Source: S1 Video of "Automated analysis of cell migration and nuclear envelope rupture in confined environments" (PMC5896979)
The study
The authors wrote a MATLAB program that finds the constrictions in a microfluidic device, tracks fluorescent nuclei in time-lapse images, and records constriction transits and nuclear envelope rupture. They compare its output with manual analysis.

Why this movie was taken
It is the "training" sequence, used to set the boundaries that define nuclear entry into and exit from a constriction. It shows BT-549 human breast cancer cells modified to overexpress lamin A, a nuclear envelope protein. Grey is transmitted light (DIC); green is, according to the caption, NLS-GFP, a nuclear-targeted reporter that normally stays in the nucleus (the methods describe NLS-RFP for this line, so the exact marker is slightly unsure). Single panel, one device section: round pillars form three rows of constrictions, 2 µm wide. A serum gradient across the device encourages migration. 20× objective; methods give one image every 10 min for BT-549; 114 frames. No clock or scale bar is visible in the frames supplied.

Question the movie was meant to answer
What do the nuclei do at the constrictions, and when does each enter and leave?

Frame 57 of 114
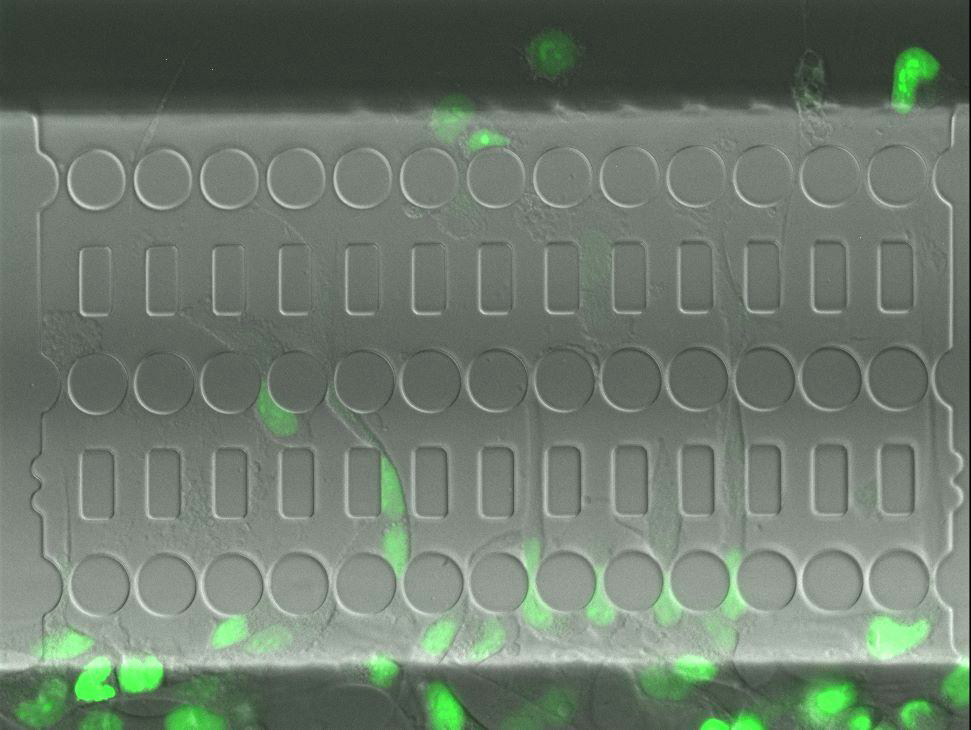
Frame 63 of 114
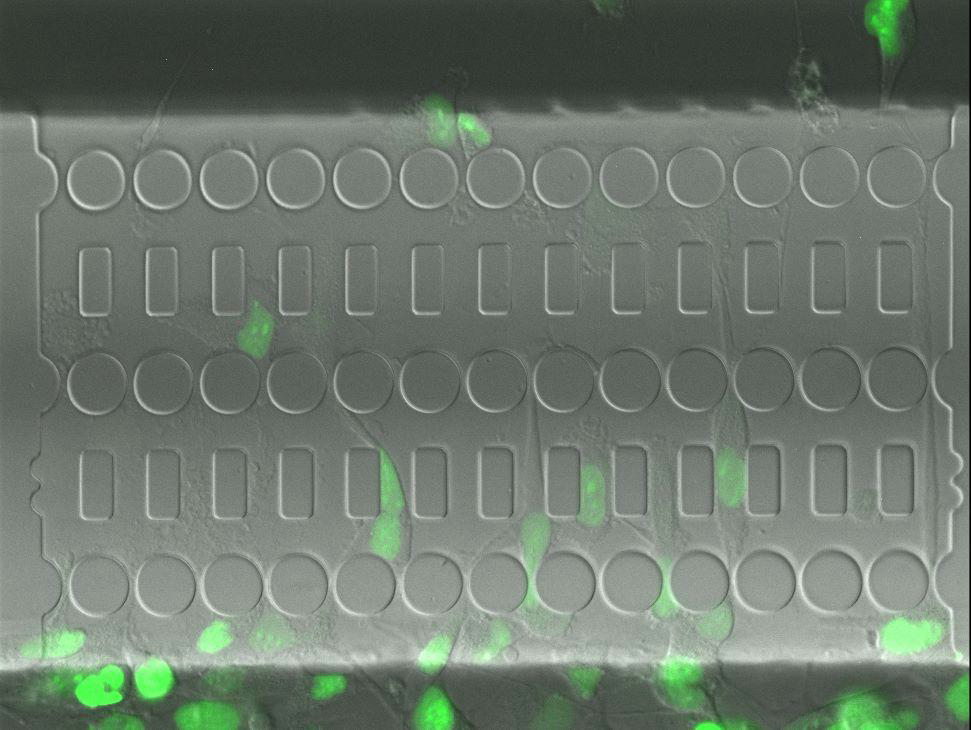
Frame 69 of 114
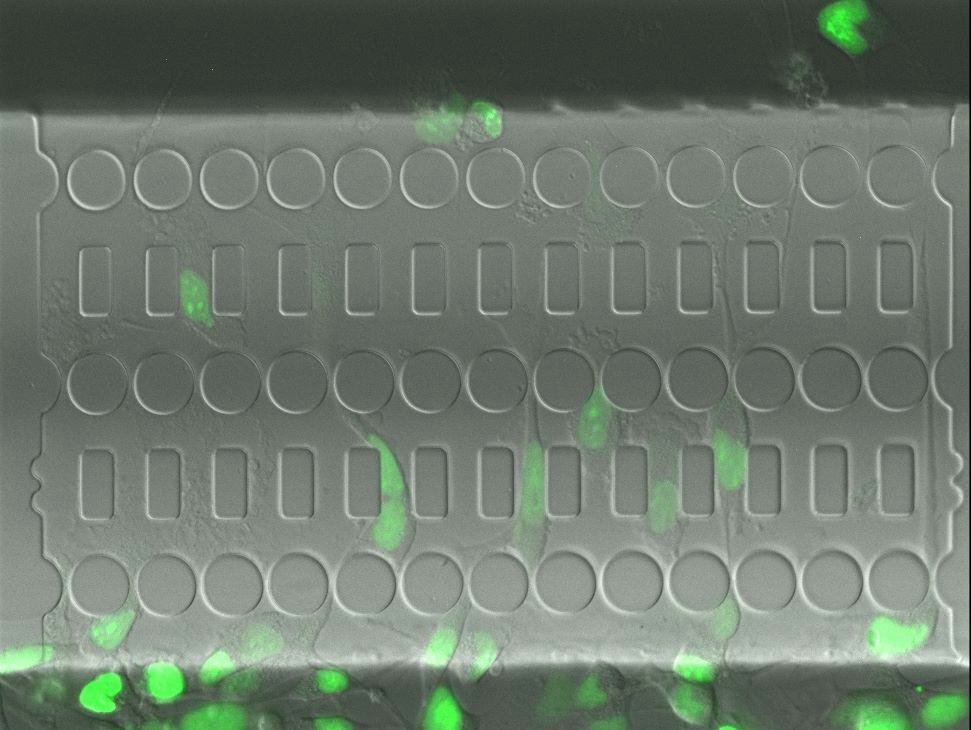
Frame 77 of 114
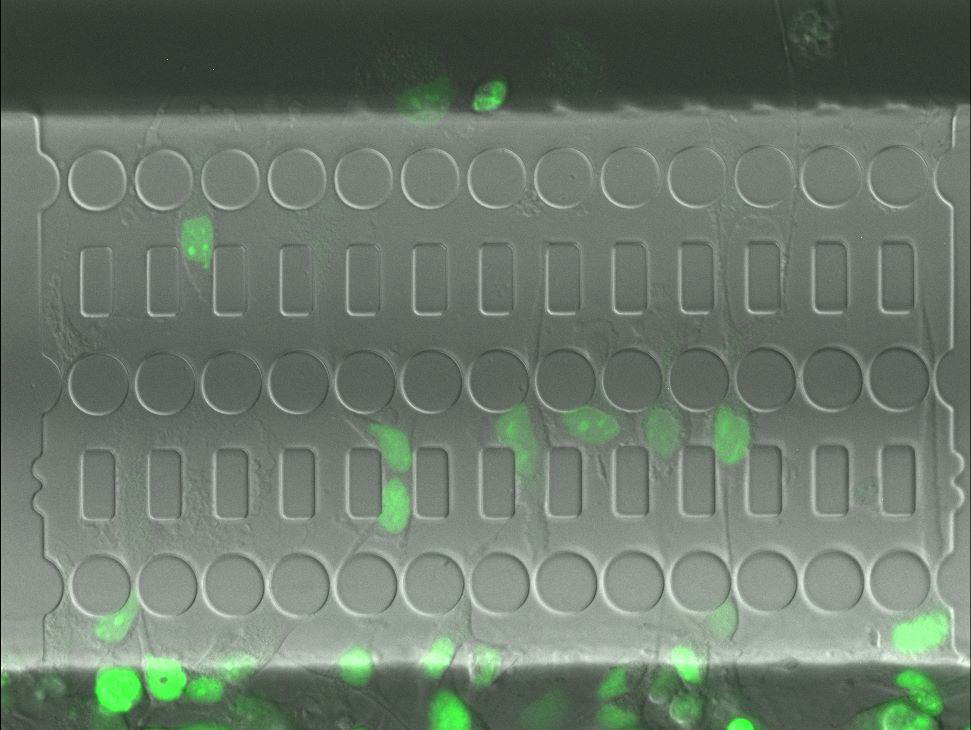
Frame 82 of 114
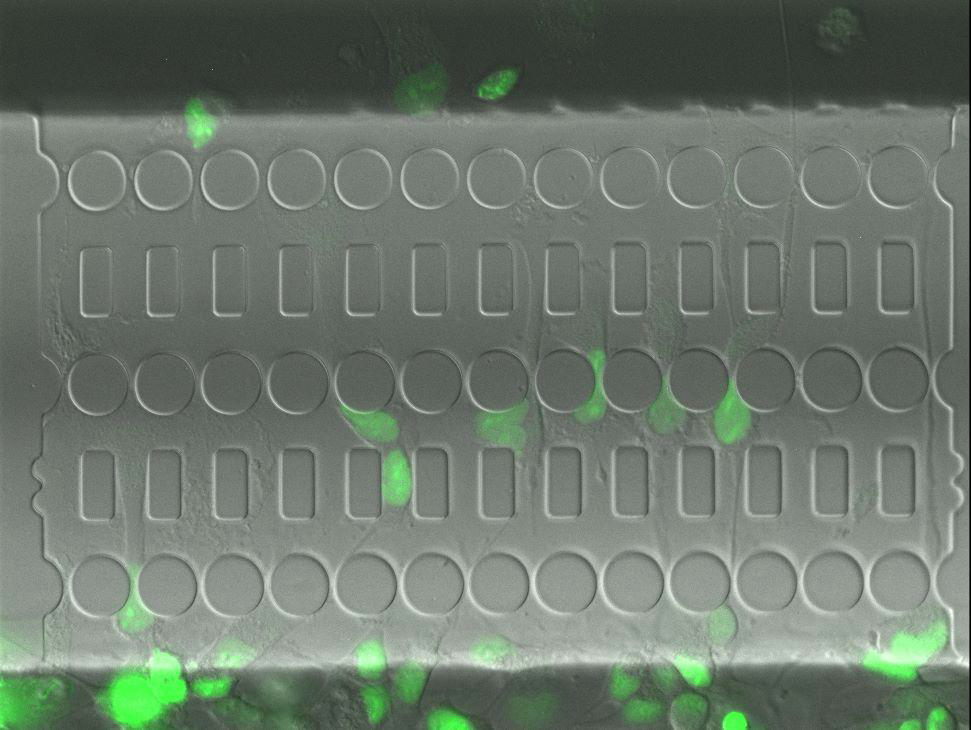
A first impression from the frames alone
Two nuclei exchange speed rank between successive rows. Seen: the farthest wedged nucleus of the cohort releases from the first row by frame 59, then becomes a teardrop at the second row by about frame 81 and is still there at frame 114. The former crescent is the slow one at the first row, with its rear caught through about frame 65. Yet it becomes an hourglass at the second row by frame 87 and is through by about frame 91. Inference: for the same nucleus in nominally equal gaps, transit time is not a stable property, so front grip, rear anchorage, cell-cycle state or local gap geometry may outweigh fixed nuclear stiffness. It matters because transit time is often read as nuclear deformability.

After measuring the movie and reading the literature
Slow nucleus passes next gap much faster
One cell nucleus that took about five hours to squeeze through a first narrow gap took about one hour in its final attempt at the next, while a neighbour that was almost as slow at first then stayed stuck; this is one pair in one movie, and its cause is untested.

Tests that could settle the cause are missing: gap width is not resolved, there is no cell-cycle or stiffness readout, and only nine nuclei could be paired. What follows is one reversal in one movie.

Nucleus A leaves row 1 at frame 59, but it had been wedged there since about frame 34-35, some 250 min. It was second slowest of nine, not fast; the fast one was its neighbour at gap 598, through in three frames. The former crescent, B, spent about 31 frames in its gap after abandoning an adjacent one. At row 2, A is wedged from frame 79 to the end, at least 35 frames. B enters at 71-75, withdraws, then passes from 84/85 to 91. The order therefore reverses, though the row-1 gap between them is small. B fails again at row 3 before the movie ends.

Is transit time unstable in general? Pairing nine nuclei gives a positive but borderline rank correlation (0.53-0.60, p 0.05-0.07; without B 0.52-0.62, p 0.05-0.10), with 23 of 36 pairs concordant, 10-11 discordant, and ICC 0.47. That neither shows a stable trait nor rules one out. In the control movie, three nuclei crossed row 1 in 5-7 frames, yet one of them did not pass row 2; which one is unresolved. That speaks for variability.

Causes are untested. A's green rises 3.5-fold, mostly while already stuck, and its apparent area gain is inflated by a fixed threshold. Cell-cycle effects on confined speed are known, but the same study finds S/G2 nuclei softer. A's second gap may be slightly narrower, within error, and my two width estimates disagree about the rows. Faint green trails B after row 1, with a brief dip and recovery of its total signal, but its mean hardly changes.

I read part of the paper alongside the first frames, not strictly after the measurements, and used its boundary rule; timings were therefore not blind to its method. Fig 5A pools these same events; points near 310, 250 and 220 min fit my measurements (inferred). The passages read do not link events by nucleus, though they discuss failed attempts. Two probable prior papers could not be opened.

My judgement: the reversal is real but modest, and is adequately explained by a partly repeatable time measured with large attempt-to-attempt noise. The next test is within- against between-nucleus variance in many cells, with gaps measured at higher resolution and unfinished transits kept.

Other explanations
1. Local gap width (about 20%; not excluded). Edge spacing at row 2: A 7.1±0.5 px, B 7.8±0.2; row 1: A 6.0±0.2, B 5.9±0.3. So A's second gap may be about 0.3 µm narrower, within error. The gap at x≈662, also 7.1 px, was slow (23 frames); x≈596, 7.4 px, took 6. Pillar fits point the same way for A and B (2.9 against 4.0 px) but make row 2 narrower than row 1, where edge spacing makes it wider. The two methods conflict, so neither is reliable at a 2 µm gap of about 4 px.

2. A grew or advanced in the cell cycle (about 25% as contributor; untested). For: green rises 3.5-fold in frames 59-114, while B's is flat over 62-92. By entry at frame 79 the rise was 1.5-fold and area 1.14-fold. Against: most of the rise comes while already stuck; the area rise (1.4-fold by 114) uses a fixed threshold, so brightening inflates it; and Krause 2019 finds S/G2 nuclei softer, though larger and slower in confinement.

3. B remodelled or leaky after row 1 (about 10%; untested). For: long thin shape; faint green behind the nucleus, +3 to +7, frames 68-75. Nuclear total dips about 30% from frame 66 to 70 and recovers most of it by 74. Against: nuclear mean stays about 29-33; the mask changes as B leaves the bright lower strip; B fails again at row 3.

4. Identity swap of A or B: under 3%; tracks continuous.

5. Definition: counting all attempts changes B's times (64 to 20, not 31 to 7) but not the sign.

Rivals 1-3 can act together with the main explanation.

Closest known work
Nearest opened: PMC5896979 (source). Same: the same transit events, and one event scored as a failed then a successful attempt. Differs: events pooled, not paired by nucleus. What is left as new is only the pairing by nucleus, in 9 nuclei.
PMC6627020 (Krause 2019, passages read): same, nuclear size, stiffness and confined speed vary with cell-cycle phase, including in a single cell followed over time; differs, HT1080 in collagen, no serial identical gaps.
PMC11338266 (Sci Adv 2024, passages read): same, an explicit random term in nuclear motion, and nuclear plasticity suggested as a source of memory effects; differs, no successive-gap correlation in the passages read.
PMC7577492 (not opened; abstract seen): modelled plastic nuclear deformation.
PMC4243304 and PMC4833568 could not be opened. I suspect, from memory only, that they or related device papers compare successive gaps, so absence from print is not shown.

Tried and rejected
- A as a fast row-1 crosser: rejected.
- General instability of rank: not supported in S1, where order leans positive, but the lean is only borderline; S2 leans the other way in 1 of 3 nuclei.
- Gap width as cause: two estimates conflict; the edge estimate also failed at x≈329 in row 2 and at three row-3 gaps.
- Clear envelope rupture of B: not shown.
- Automatic tracking merged two touching nuclei at gap 399; their times were read by eye.
- My first draft said the S2 pair both passed row 2; the frames do not settle which edge nucleus passed, and one did not.

